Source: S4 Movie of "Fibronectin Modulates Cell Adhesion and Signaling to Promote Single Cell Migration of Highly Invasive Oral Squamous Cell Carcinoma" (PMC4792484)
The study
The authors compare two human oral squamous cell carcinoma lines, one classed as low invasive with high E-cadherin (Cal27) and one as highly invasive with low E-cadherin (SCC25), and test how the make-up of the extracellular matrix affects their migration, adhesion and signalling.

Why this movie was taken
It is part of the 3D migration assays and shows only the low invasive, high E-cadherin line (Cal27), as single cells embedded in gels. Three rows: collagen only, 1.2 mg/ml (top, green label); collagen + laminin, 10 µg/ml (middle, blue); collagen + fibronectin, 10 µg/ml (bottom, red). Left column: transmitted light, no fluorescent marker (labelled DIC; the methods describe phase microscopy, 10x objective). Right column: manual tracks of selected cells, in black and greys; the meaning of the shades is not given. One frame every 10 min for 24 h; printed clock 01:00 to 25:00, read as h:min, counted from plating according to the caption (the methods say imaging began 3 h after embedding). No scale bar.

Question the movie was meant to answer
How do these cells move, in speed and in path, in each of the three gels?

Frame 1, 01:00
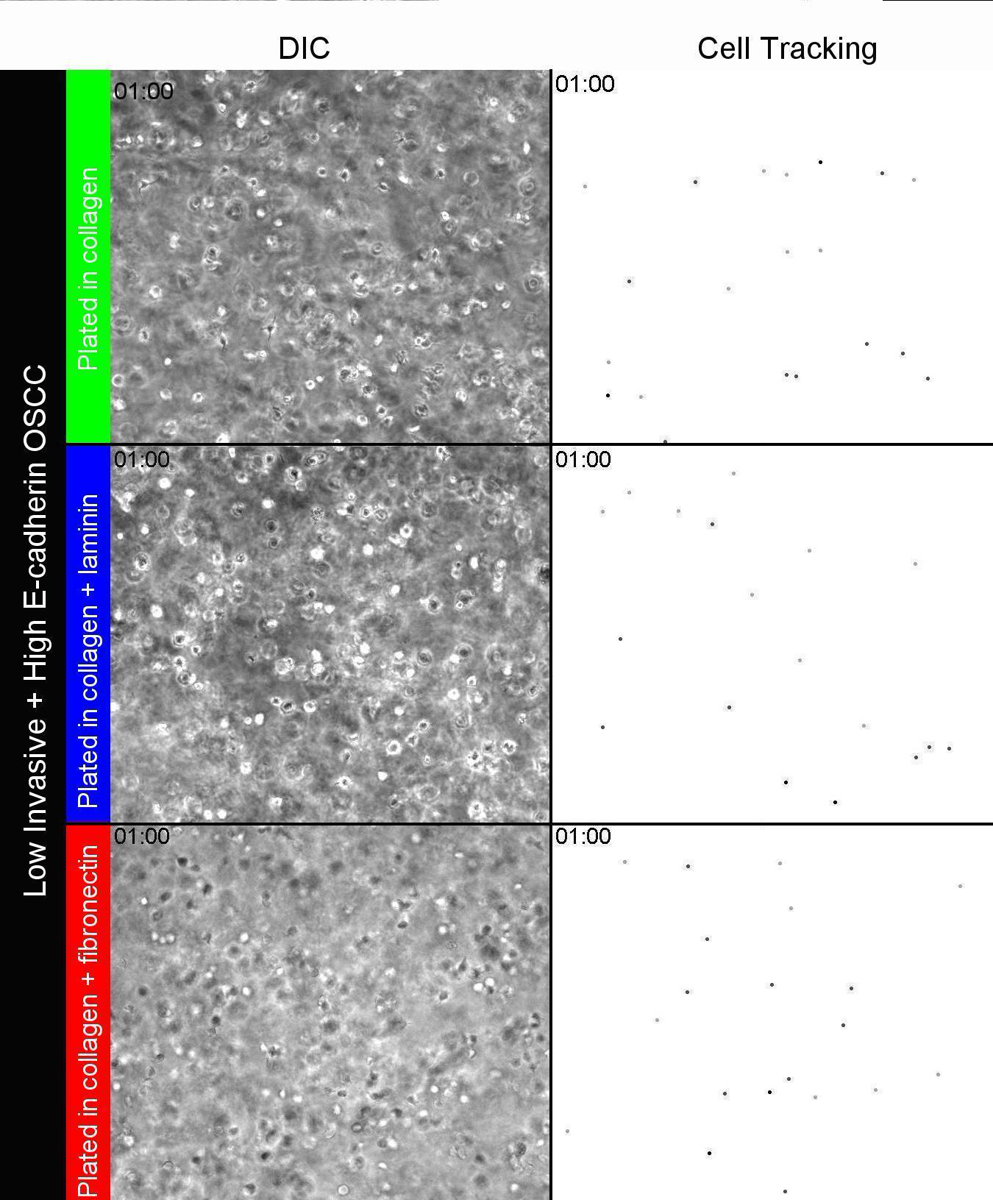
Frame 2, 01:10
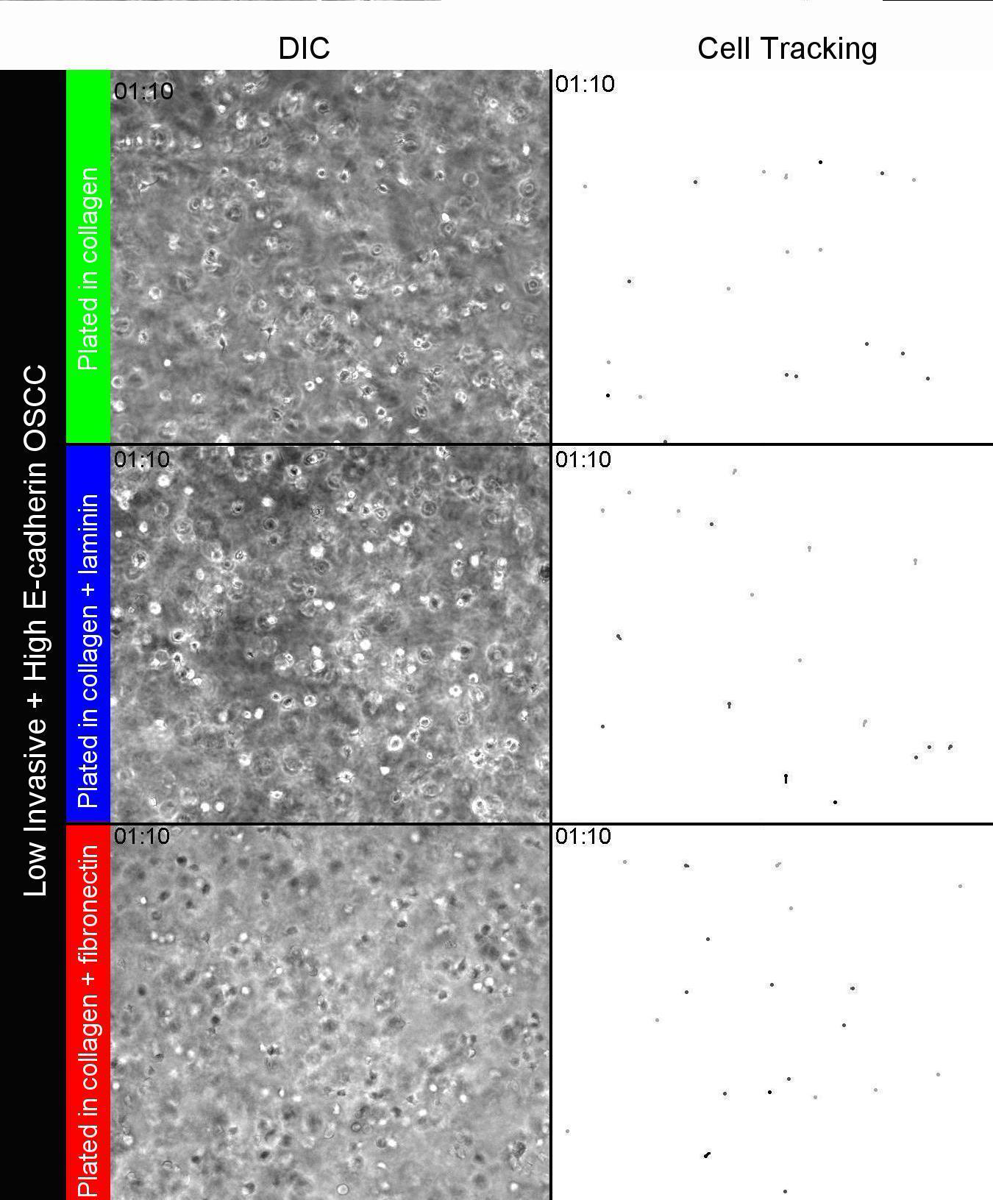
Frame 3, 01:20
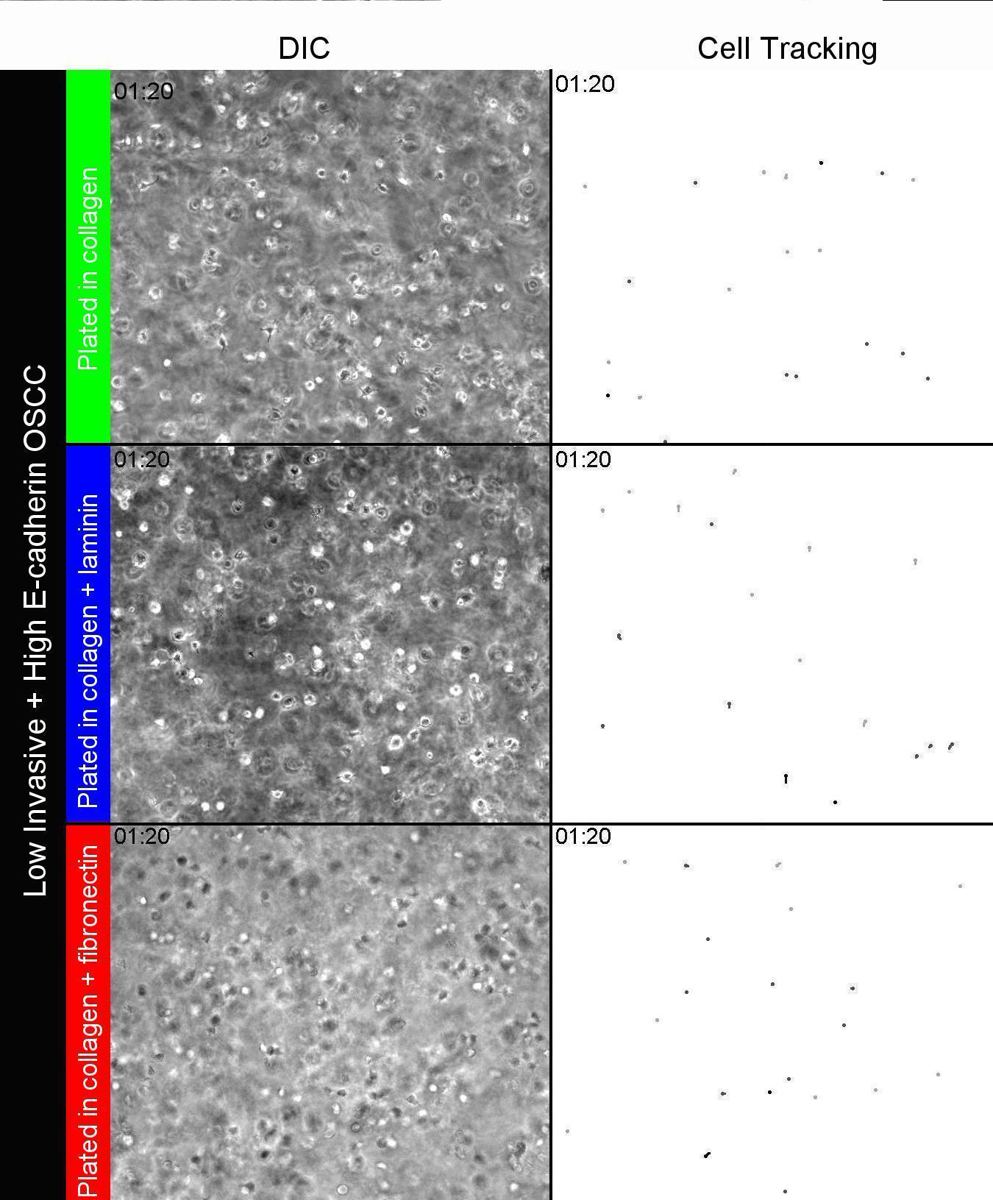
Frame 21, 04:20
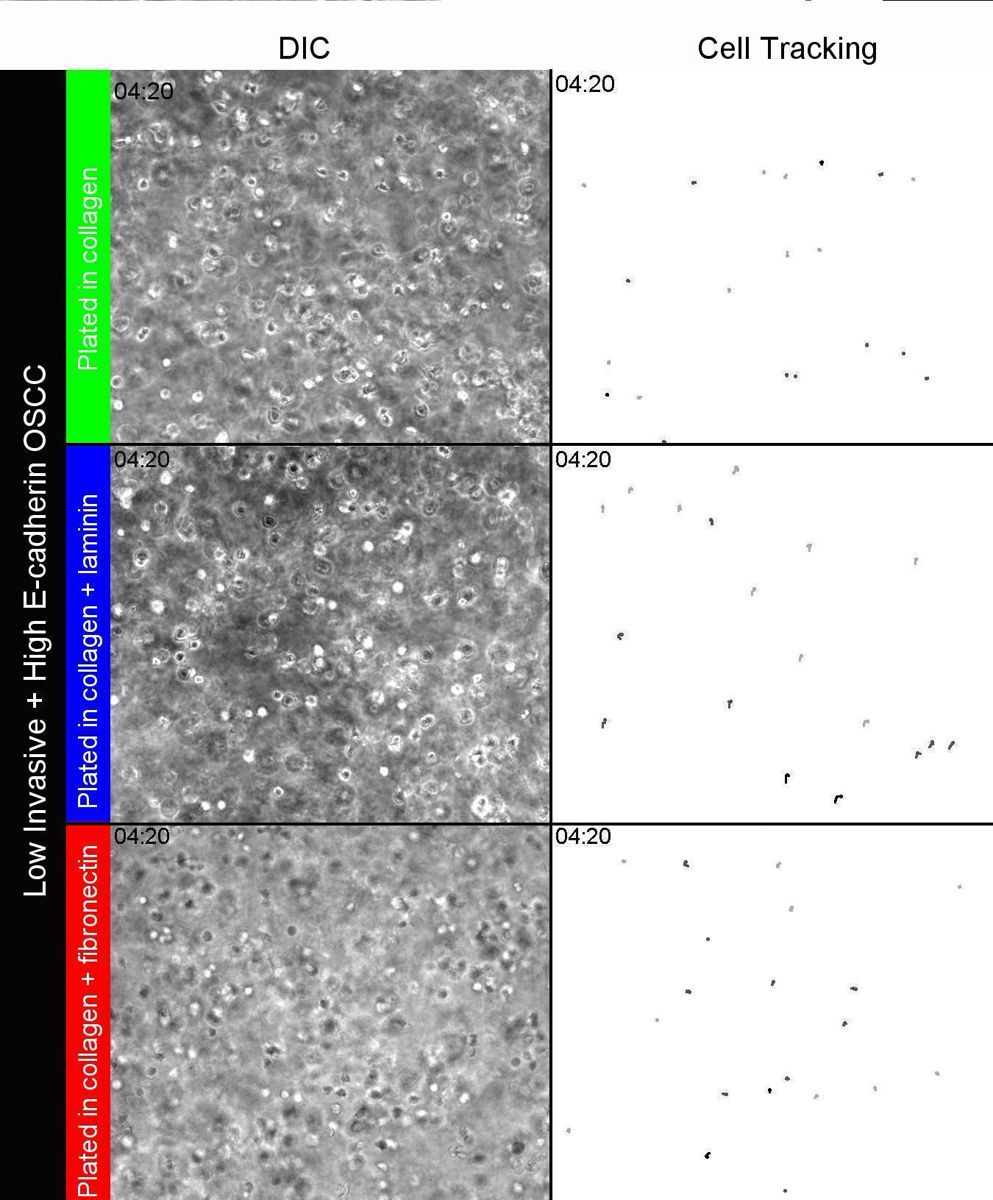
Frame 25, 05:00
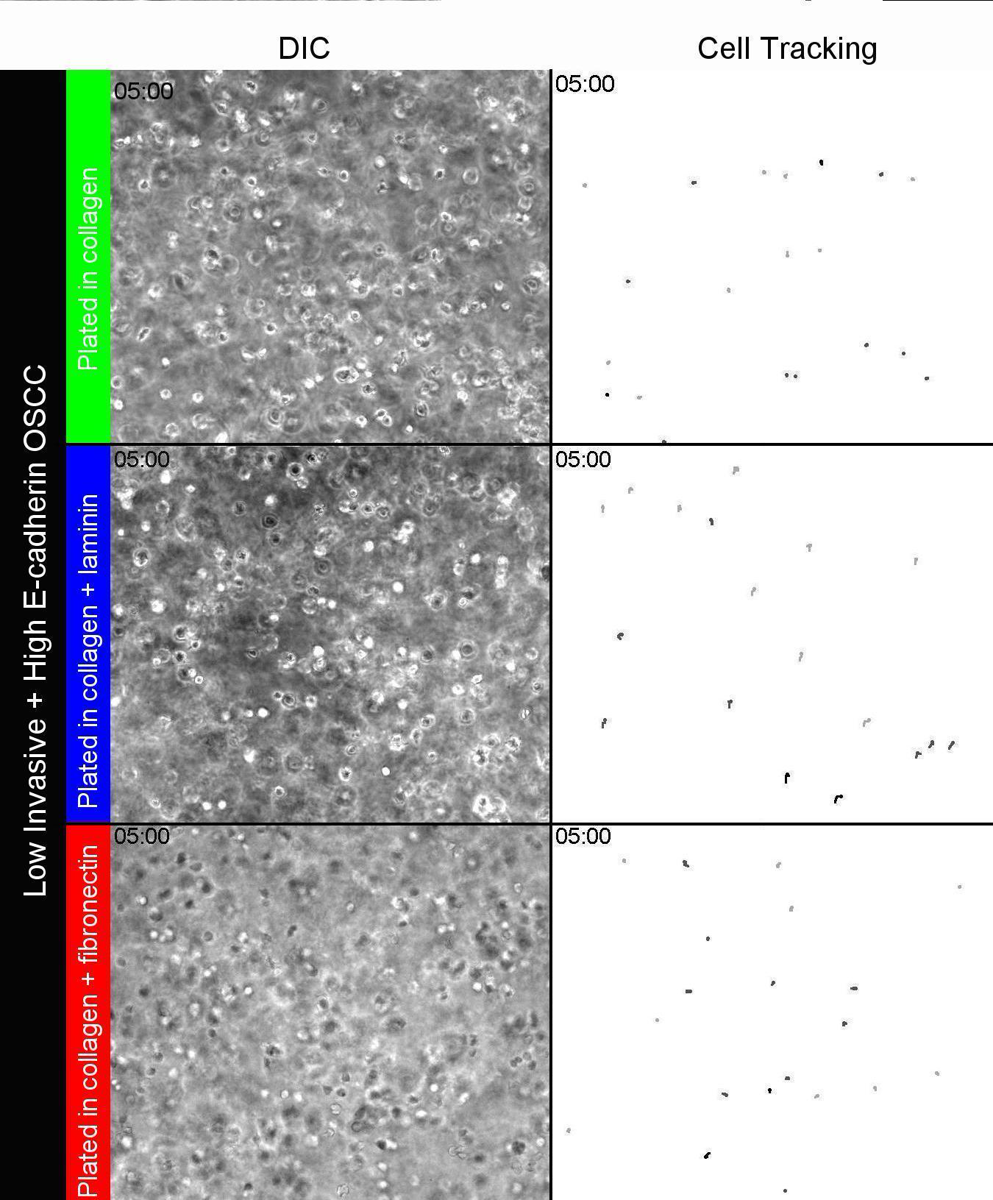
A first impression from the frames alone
Non-uniform gel deformation in the first interval writes much of the laminin track length. Frames: tracked and untracked cells move together in a smooth field. Displacement is several times larger at one side than the other, with squeezing along one axis and widening across it, and it nearly stops by 01:20. Much of the final laminin track span is present early, and the longest, parallel track tails lie in the lower part of the field. Inference: matrix displacement could be scored as migration and could bias a laminin versus collagen comparison. The strain may be settling, evaporation, detachment of the gel, or collective contraction.

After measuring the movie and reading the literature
Shared gel motion lengthened the laminin tracks
In one laminin-containing gel the cells and the matrix between them slid and fanned out together in the first ten minutes and then drifted slowly, and once this shared motion is subtracted the 17 tracked cells no longer span detectably more than those in plain collagen, although the path-length speed the paper reports is little affected.

Cells in a soft gel can be carried by the gel, so crawling can be judged only against the matrix. In this movie of Cal27 cells the matrix behaved differently in one of the three gels.

Between the first two frames the laminin gel moved as a smooth sheet. The 115 cells measured shifted mostly by 1 to 5.5 px, least at the top and most in the lower part, and neighbours pointed the same way (cosine 0.99). The field widened by 0.81% and shortened by 0.79%, with no net area change in the plane. Cell-poor patches moved likewise, with about half the gradient. Collagen and fibronectin gels also jumped, but rigidly. The strain was over in one step and did not recoil. The first reader's observation is right.

The shared motion is in the authors' own drawing: 17 of 17 laminin tracks lie within 45 degrees of the predicted passive direction, against 9 of 19 in collagen and 7 of 19 in fibronectin. I then followed cells at the authors' positions. Laminin tracks spanned 1.43 times those in collagen (17 and 19 cells). After subtracting gel motion estimated without the tracked cell, the ratio was 1.04, with an interval of 0.83-1.38; extent fell in 14 of 17 cells. Added motion of 8 px was still detected, and most of the span in the invasive line survived. So an excess is no longer detectable, though a moderate one is not excluded.

The interpretation needs limits. Only 23% of the drawn laminin span is present by 01:20, 67% by 05:00; slow drift adds to the first event, and final track length does not follow position in the field. The paper's speed is total path per slice, and path barely changes when the first interval is dropped (49.5 to 45.6 px). My tracker does not reproduce the published speed gains even before correction, so Fig 1F is not tested. The remark on directional persistence with laminin is the exposed one.

The cause is untested. An outward fan, one step and unchanged area favour passive settling over contraction, but a slow later shortening leaves contraction open, and a push from outside the view fits as well.

The one-step strain was absent from all six gels of S5 and S6: one gel in nine. The laminin panel also holds five out-of-order repeated frames. The passages read give no drift correction, and the need for one is known. This is a real but ordinary artefact, useful to anyone re-analysing these tracks.

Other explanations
Rivals for the first-step strain; shares are judgements and sum to about 100% with settling.
(a) Stage drift or refocus alone, 5%: would be rigid or isotropic; fits collagen, fibronectin and later laminin drift, not +0.81/-0.79%.
(b) Collective cell contraction, 7%: against it, outward fan, one step, no area change. For it, a slow further shortening in laminin by the end, which may be accumulated error.
(c) Push from outside the view (bubble, pipetting) or partial detachment, 13%: a 5-parameter source has rms 0.51 px, equal to a 12-parameter quadratic and better than affine 0.59, but its centre (y about 620-650) is outside the view and poorly fixed.
(d) Evaporation, 2%: should go on and shrink the gel from the start.
(e) Illumination or refraction change, 5%: brightness does change from frame 1 to 2, but in-focus cells move up to about 5 px and stay displaced.
(f) True coordinated migration, 3%: out-of-focus cells and cell-poor patches move the same way.
Frame 1 taken earlier than its clock says is compatible with any of these (about 10%): later laminin frames are misordered.
Separate rival for the track excess: laminin-driven migration, about 15% as a main part, since the held-out interval reaches 1.38.

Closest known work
Nearest opened: PMC11355451 (passages): stage drift and jitter must be removed before cell velocities are computed in multi-sample time-lapse. Same error class; it treats lateral image shifts. What is left as new is only the case: a non-uniform, one-step strain in one S4 gel and its measured share in those tracks.
PMC3137636 (opened, passages): unmarked cells tracked by phase contrast in 3D gels; 'drift' there is tracker drift; no gel-motion correction in the passages returned.
PMC9098560 (opened, no match for drift terms; abstract): phase correlation maps fibre deformation by migrating cancer cells; similar measurement, cell-caused deformation.
PMC6478854 (abstract only): collagen deformation fields from contracting fibroblasts.
PMC6702460 (abstract only): collagen gel contraction assay.
No re-analysis of S4 found in 7 searches.

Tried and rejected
Frame duplication as cause of the jump: five repeats, all from frame 40 on. Pure stage shift: rejected by strain. Circular correction (cell included in its own field): held-out field gives the same result, 1.04. First interval as cause of path-length speed: removing it takes about 4 of 49.5 px. Unique source point: position undetermined. First flow run returned no output, replaced by a check. No calibration, so values stay in pixels.

